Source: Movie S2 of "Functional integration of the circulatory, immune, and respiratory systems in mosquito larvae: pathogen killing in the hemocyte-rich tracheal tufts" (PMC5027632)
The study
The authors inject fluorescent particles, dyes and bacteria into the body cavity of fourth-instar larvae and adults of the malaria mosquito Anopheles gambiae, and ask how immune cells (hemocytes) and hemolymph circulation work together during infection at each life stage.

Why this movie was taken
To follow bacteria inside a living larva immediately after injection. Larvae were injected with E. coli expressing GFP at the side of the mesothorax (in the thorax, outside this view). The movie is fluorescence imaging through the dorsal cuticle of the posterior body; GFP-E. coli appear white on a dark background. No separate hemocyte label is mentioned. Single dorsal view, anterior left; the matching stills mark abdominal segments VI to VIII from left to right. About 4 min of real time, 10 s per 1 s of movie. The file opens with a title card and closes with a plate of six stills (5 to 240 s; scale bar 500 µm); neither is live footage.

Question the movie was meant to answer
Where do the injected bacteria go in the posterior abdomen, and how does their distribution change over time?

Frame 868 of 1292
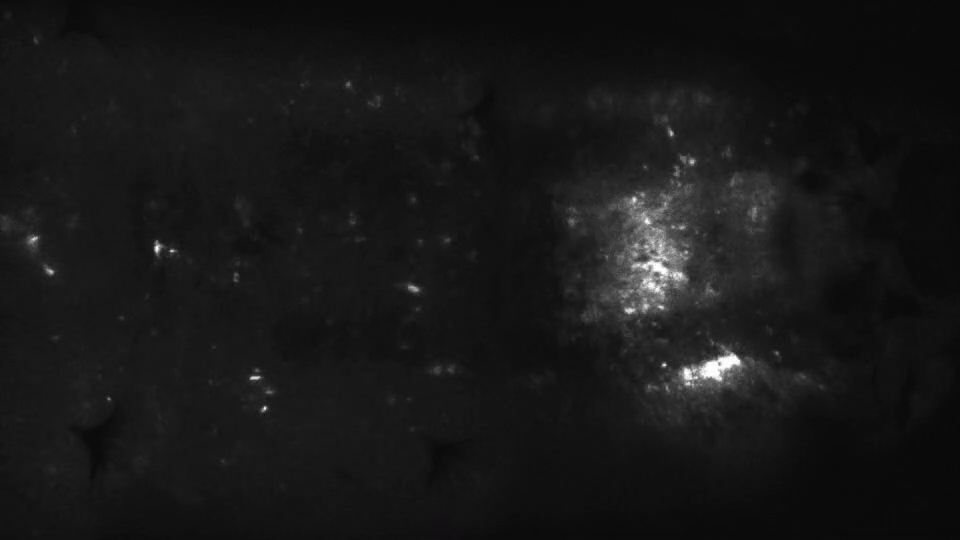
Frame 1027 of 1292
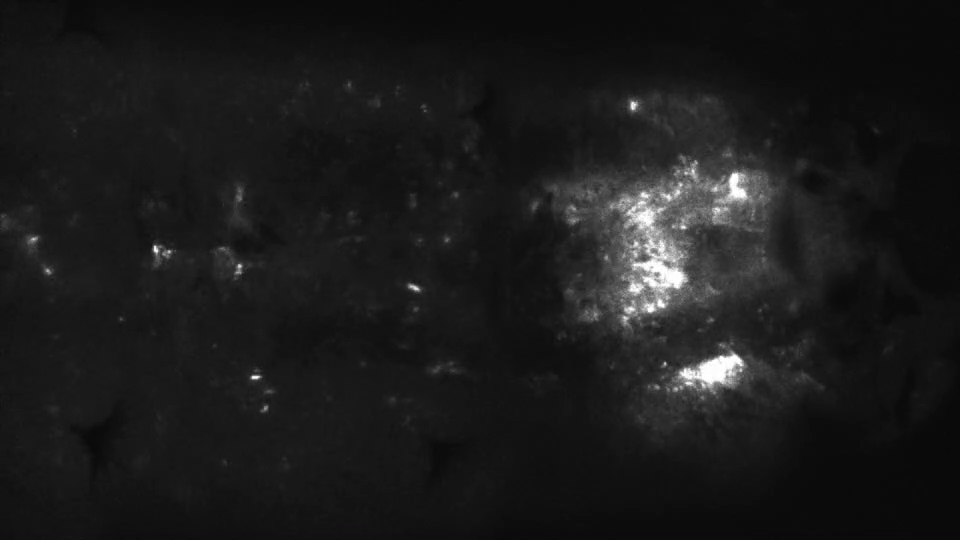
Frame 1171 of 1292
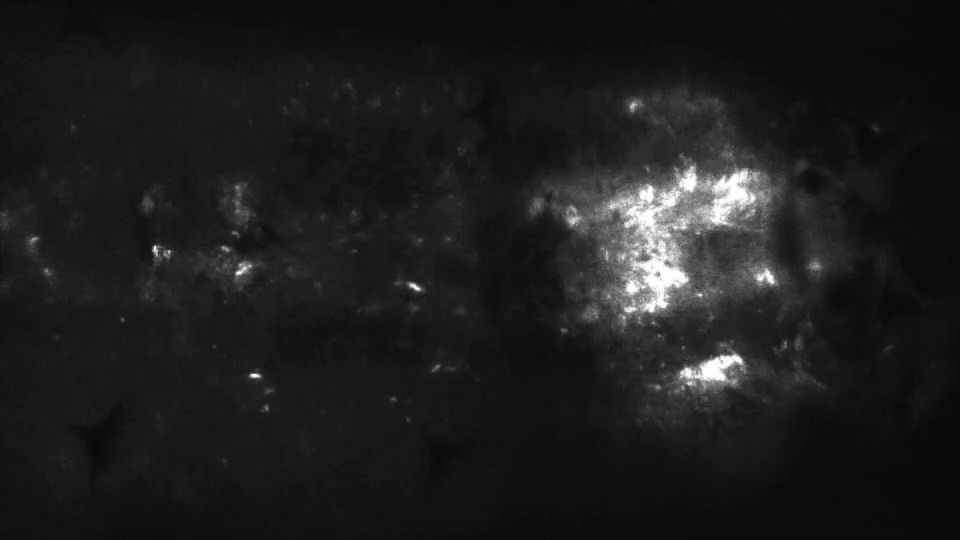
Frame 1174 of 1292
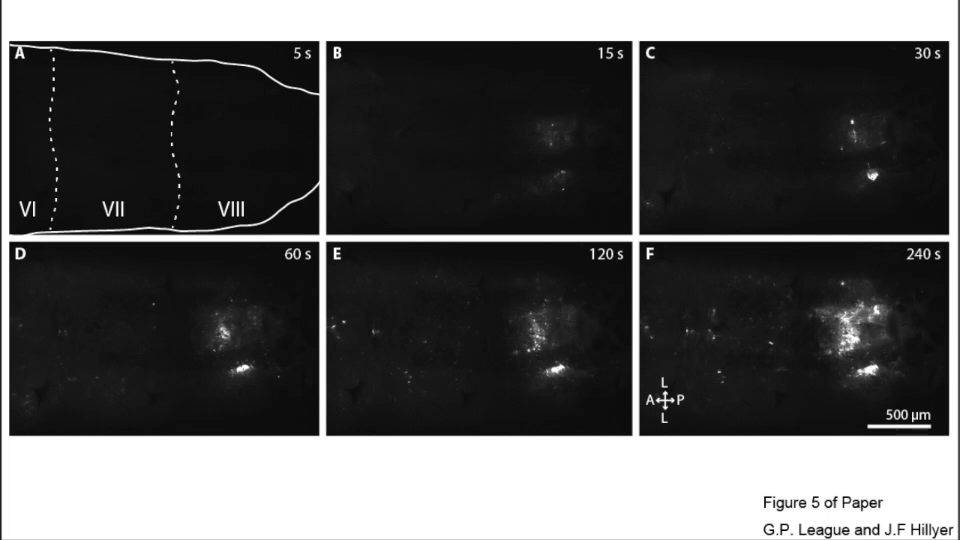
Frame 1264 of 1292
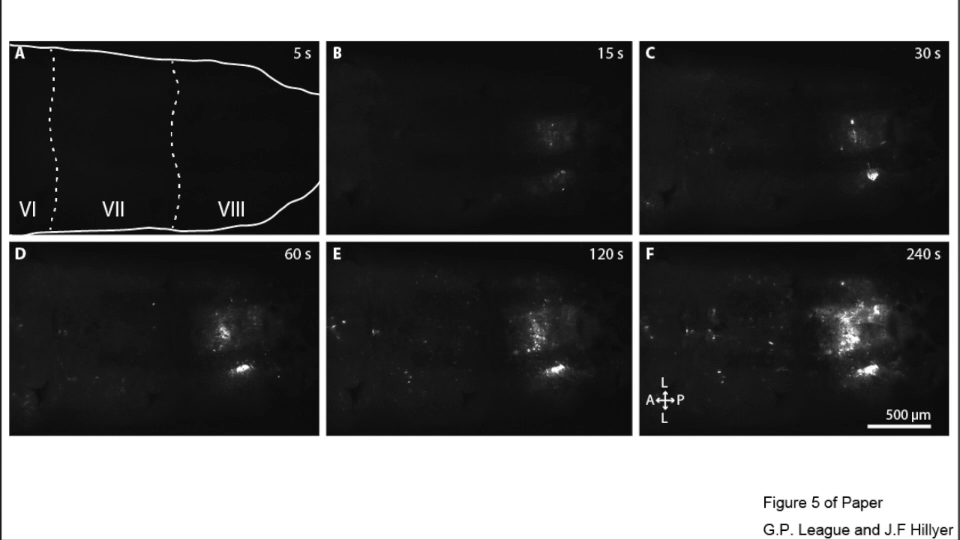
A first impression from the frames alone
Midline capture gains most of its signal late, long after the flank mass is established. The flank mass is compact and saturated by about 472, whereas the midline band changes little from about 580 to 760, then brightens and spreads from about 832 to the end. The diffuse glow over VI stays level. With a single injected dose, one would expect net capture to slow as circulating bacteria are depleted. Inference: hemocytes may become more adhesive after first contact, captured bacteria may recruit others, a thoracic depot may keep releasing bacteria, or bacteria may be handed over from other sites. The plateau followed by a rise is not explained by simple delivery. Flank saturation prevents a fair comparison of its later rate.

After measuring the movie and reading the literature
Bacterial build-up pauses, then surges, in mosquito larva
In the one injected mosquito larva filmed, bacteria gathered at the tail-end breathing tubes within seconds, almost stopped building up for about a minute, and then built up again in a larger second wave whose cause the movie cannot show.

This rests on one larva and one movie. The tests that would identify a cause (ventral or thoracic bacterial counts, labelled hemocytes, beads, a focus series, a second larva) cannot be run here.

Mosquito larvae draw hemolymph into the heart at the tail, where hemocytes sit on the tracheal tufts. Does capture there simply run down after one injected dose? In this larva it did not. Midline fluorescence rises steeply at first, changes only from 40.5 to 44.9 between about frames 580 and 760, then reaches 98.6. The turn-up is sharp: frame 788 for the core, 818 for the whole box. The rate rises up to tenfold from its trough, peaks near frame 955 and then more than halves. About 62% of the final signal arrives after about 760. No splice, gain change or step in position was found. Two of five fixed spots faded, however, and the new signal is hazier, so redistribution in depth remains possible, about 20%.

The claimed contrast with the flank fails. The flank rises again too, from 49.4 to 61.8, before levelling off; the upper tuft and VII heart strip also turn up by 818. Other parts follow later, up to frame 926, so the timing is shared only loosely. By the end a band and paired foci lie along the heart through VII into VI, while lateral tissue is flat.

Supply is ambiguous. Drifting bacteria in the lower lateral channel fall from 9.7 to 3.2 per frame with stable synthetic-spot recovery, but the upper channel shows no trend. The heart-strip glow follows accumulation, not rate. In favour of delivery, the paper draws the main inflow ventrally, out of view, and large clumps pass near the onset, although few of them and not all one way. Late delivery is my best inference, about 45%. More efficient capture is about 22%; growth favours already loaded places, but hemocyte density would do the same.

Figure 5 displays the 60, 120 and 240 s difference, but the text found discusses only the start and quantifies 4 h and 24 h. The nearest other paper opened reports adult capture within seconds and little hemocyte movement for 1,000 s, which argues, across stages, against early recruitment. What is left as new is a pause followed by a second wave within four minutes, seen once, cause unknown. It is a modest lead.

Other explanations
1. More efficient capture (hemocyte activation or trapped bacteria trapping more), about 22%. FOR: lower-channel supply falls to about a third while the midline rate rises up to tenfold from its trough; gain is larger where signal was already high (Spearman 0.64, 0.71) and spread over many blocks. AGAINST: hemocyte-dense blocks would be both bright and fast anyway; the top brightness quarter gains no more than the third quarter after 905 (56.6 against 56.0; saturation may contribute); the upper channel does not decline; the flank, upper tuft and VII heart strip also turn up. Needed and not possible: supply, hemocyte label, beads.

2. Redistribution, hand-over or a depth change, about 20%. FOR: haze grows; 2 of 5 fixed spots faded, one just before onset; deep tuft is unseen. AGAINST: no step in position; 3 of 5 spots persist; segment-wide light rises, whereas refocusing roughly conserves summed widefield light. No focus series, so not excluded.

3. Free GFP taken up by pericardial cells, about 5% for the main mass (possible share of the VII foci). FOR: Figure S6 shows this at 4 h; the VII band has that layout. AGAINST: lateral background flat, minutes only, many foci granular.

4. Gain, splice or bleaching artefact, under 3%.

5. Scatter from the midline: may add to the flank rim and nearby strip; does not explain granular foci in VII or the VI band.

Remainder: unassigned or a mixture.

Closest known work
PMC5027632 (source; opened by passages and figures): same movie. Reports onset and place; Figure 5 displays the later gain without comment.

PMC3510235 (King and Hillyer 2012; opened by passages), nearest other paper: adult Anopheles, 5 s interval imaging; resident periostial hemocytes take up E. coli within seconds, little hemocyte movement in the first 1,000 s, at least 6 more arriving in the first hour. Same: immediate capture at heart inflow and a time course. Differs: adult; no pause then surge in the passages read. What is left as new: the plateau and second wave within 4 min, in one larva.

PMC6121077 (opened by passages): adult hemocytes attach to and detach from circulatory structures; no bacterial accumulation kinetics in passages read.

PMC5539753 (opened by passages): larval hemocytes at tufts, phagocytosis within minutes; no kinetics found.

PMC10321396 (opened by passages): lepidopteran aggregates within 30-60 s, stabilising for yeast; second stage at 2-6 h, not 2 min.

PMC2944847 (abstract only): abdominal contractions aid hemolymph propulsion; a lead for pulsed delivery.

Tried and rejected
- Splice, duplicates, gain change: rejected; 30-frame spikes are keyframes.
- Drift or refocus step at onset: none found; at most 1.5 px at landmarks by the end. Depth change not fully excluded.
- A few clumps landing as main cause: 22-28% of gain in single-jump blocks.
- Heart rate from flicker: 25-frame period sat on my own frequency cut-off; later windows inconsistent and aliased. Not used.
- Streaming speed by cross-correlation: peak beside the exclusion window. Not used.
- Heart-strip mover counts (about 3 to 10 per frame): contaminated by beating fixed spots. Not used as supply; read at face value they would favour rising supply.
- Heart-strip glow as a supply gauge: tracks accumulation, not rate.
- Strict synchrony of all regions: withdrawn; breaks range 770-926.

